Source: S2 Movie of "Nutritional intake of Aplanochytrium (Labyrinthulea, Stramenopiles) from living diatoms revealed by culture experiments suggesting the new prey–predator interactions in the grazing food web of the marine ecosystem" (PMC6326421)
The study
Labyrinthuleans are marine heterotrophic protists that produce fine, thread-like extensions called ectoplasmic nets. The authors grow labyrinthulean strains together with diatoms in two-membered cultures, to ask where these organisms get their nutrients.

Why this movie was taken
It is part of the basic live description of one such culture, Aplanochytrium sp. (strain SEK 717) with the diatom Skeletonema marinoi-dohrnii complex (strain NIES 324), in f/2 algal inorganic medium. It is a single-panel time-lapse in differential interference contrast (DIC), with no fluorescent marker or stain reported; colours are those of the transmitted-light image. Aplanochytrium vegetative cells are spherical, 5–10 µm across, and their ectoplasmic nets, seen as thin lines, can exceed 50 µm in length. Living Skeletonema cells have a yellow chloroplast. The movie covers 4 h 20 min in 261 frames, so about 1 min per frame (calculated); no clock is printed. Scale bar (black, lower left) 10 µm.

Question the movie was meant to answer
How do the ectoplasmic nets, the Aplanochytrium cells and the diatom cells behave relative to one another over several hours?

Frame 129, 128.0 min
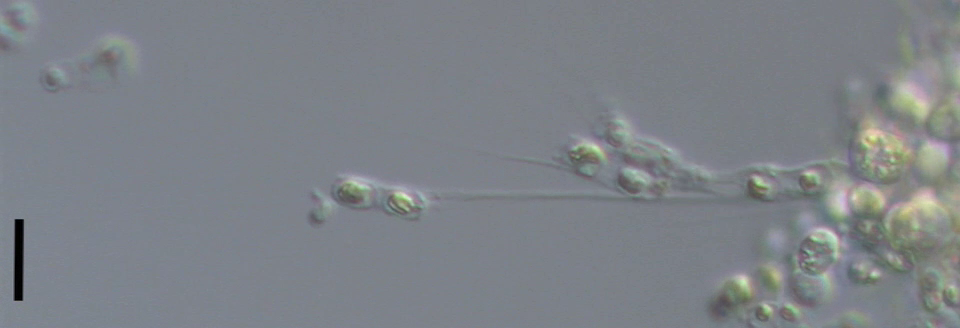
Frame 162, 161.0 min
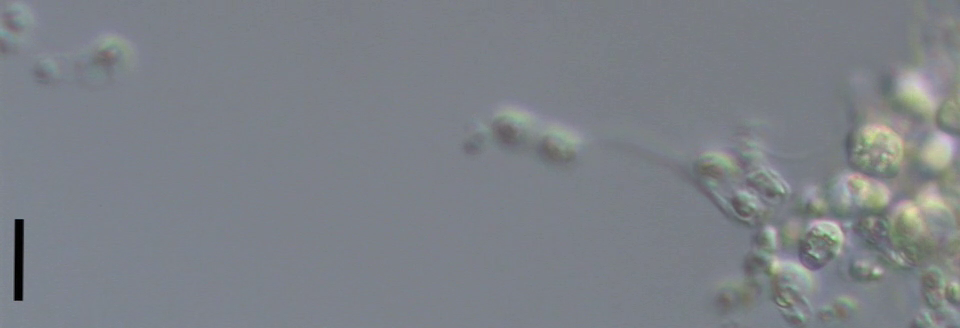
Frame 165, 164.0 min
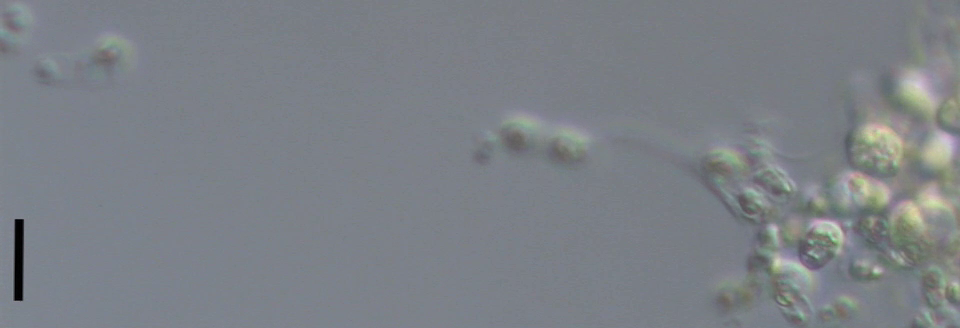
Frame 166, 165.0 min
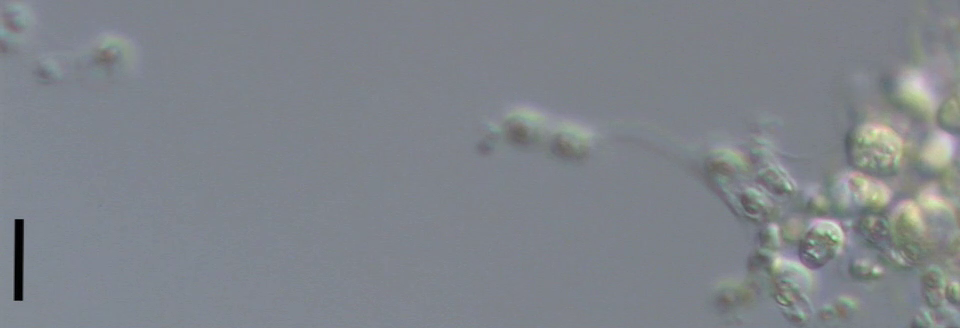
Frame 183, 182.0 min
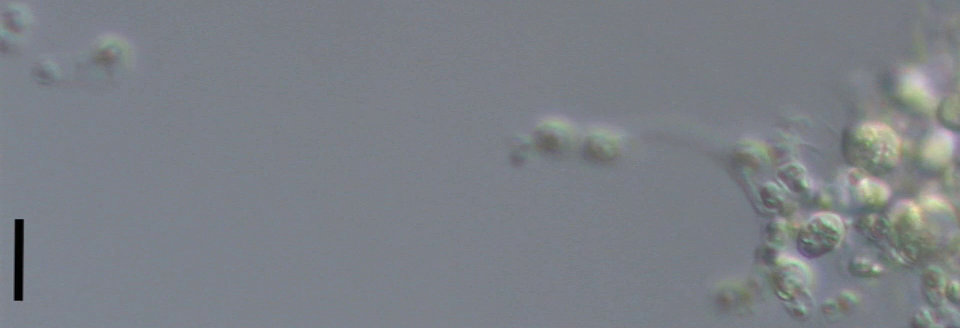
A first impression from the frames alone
A delivered diatom's pigmented mass seems to dwindle to a spot and vanish within a two-lobed body. Frames show: at 126-133 min the leading diatom arrives with a compact dark pigmented mass. By 141-163 min it lies on or in the pale body, which becomes two-lobed. A reddish-rimmed patch remains at 164-193 min, a small dark spot at 208-230 min, and nothing distinct by 243 min. Inference: this may follow one prey item from delivery to loss of visible content. The summary finds no visible digestion because it follows the other pair, which stays outside. The dark spot could instead be a vacuole of the pale cell, or the diatom may have moved out of focus.

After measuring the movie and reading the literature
Delivered diatom remnant fades among cells; digestion unproven
One shrunken diatom remnant hauled into an Aplanochytrium clump loses its yellow-green colour over two cells that already sat there, and a dark spot of another colour is seen later, but this single out-of-focus event does not show a meal being swallowed and digested.

The tests that would decide this, focal stacks and chlorophyll fluorescence, do not exist for this movie, so bodily uptake and digestion remain untested.

Aplanochytrium feeds on diatoms through threads. The source paper says the threads pierce the diatom, its chloroplast suddenly shrinks, and the contents are absorbed. The first reader asked whether one diatom can be followed from delivery to disappearance inside a cell.

The arrival is real. A pigmented mass about 2.5 um across, already small inside a clear shell, reaches the clump at frames 129-140 and is over a pale body by frame 149. Yellow-green colour then fades from that place; a maroon patch and later a purple spot occupy it.

Parts of the description change. The two lobes are not made by the meal: two bodies sit side by side from about frame 50. The spot is not a steadily shrinking remnant: its contrast grows from frame 169 to 229 and it is faint, not gone, at frame 244. The mass is short of blue and the spot short of green, and a similarly dark place appears in the neighbouring lobe at frame 238 where no delivery was seen, though that may be edge shading. On balance the spot is more likely a vacuole or optical shading; that is inference. Two results go the other way: the colour changes gradually, and although forward and backward tracks differ by 7-8 px near frame 177, the forward track ends within about 3 px of the spot. No spot was seen before arrival, but the body was then badly blurred.

Did pigment really fade? The sister mass in the same shell, which stays beside the cells, loses 49% of its yellow between frames 149 and 173. Two of two masses in a pair still on its thread blur more and lose 23-26%. So some fading beyond blur is suggested, by one object against two, with neighbours not controlled; yellow in the surrounding clump also fell, by 7-28%. Against quick loss, one of one docked remnants measured in S3 stayed visible outside the cells for about 250 min, losing 29%.

No movie opened (0 of 4) repeats the finding, and only S3 was a usable test. Fig 2, the only figure of this movie, follows the other pair. The ordinary part, shrinkage and absorption, is the paper's own result. Bodily uptake would go beyond it; my searches found no report in this group, but the movie does not establish it.

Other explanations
1. Remnant taken bodily into the pale cell and digested (about 12%). For: followed to f149, then a patch with a green cap and maroon base like the mass; gradual colour change and reconverging tracks; pigment breakdown could change colour. Against: tracks 7-8 px apart near f177, spot contrast rises, no enclosure seen, sister mass outside pales too, 0 of 1 usable S3 remnants did this.
2. Mass moved behind or under the cells with pigment intact (about 23%). For: one plane, general blur, crowded cells, S3 remnant long-lived. Against: sister mass lost 49% against 23-26% in blurred tethered masses, but it is a different object.
3. Light, colour balance or compression alone (about 5%). For: yellow in the surrounding clump falls too, right strip 24.0 to 22.3 (-7%), granular cell 26.2 to 22.3 (-15%), right lobe 33.9 to 24.5 (-28%), f145 to f175. Against: background RGB at f125-195 varies by only a few percent, and the sister mass falls further.
4. Spot present before arrival: not seen at f100-125 (contrast -1.5 to +10.2), which counts against the plain vacuole reading, but the body was far out of focus, so not excluded.

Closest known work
Nearest, opened: PMC6326421 (source). Same organisms and movie; it reports chloroplast shrinkage and absorption of contents through nets. Left over: the fate of one remnant after docking, which is unresolved here. PMC11322444 (passages): Labyrinthula species prey or grow on diatoms; no remnant fate or engulfment in the passages read. PMC12221091 (passages): Aurantiochytrium ectoplasmic network proteome; matches only in the reference list. PMC11893160 and PMC11358034 (abstracts only): vampyrellids extract and take in algal contents; another lineage and mechanism. Iwata and Honda 2018 seen only as a citation.

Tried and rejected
Forward and backward tracks differ by 7-8 px near f177 but come within about 3 px at f205: identity neither accepted nor excluded. A first track of the main pair as blur control drifted off the cells and was discarded; redone from frame positions with a local search. Colour at the leading mass mixes in host-cell colour, so no percentage loss is claimed for it. A streak joining the lobes at f149-160 looked like transfer, but the right lobe did not become yellower (33.6 at f150, 30.3 at f160). S3 remnant: 14,649 at f41 to 10,462 at f124, -29%, against rapid loss. A same-plane or matched-overlap control could not be made from this movie.

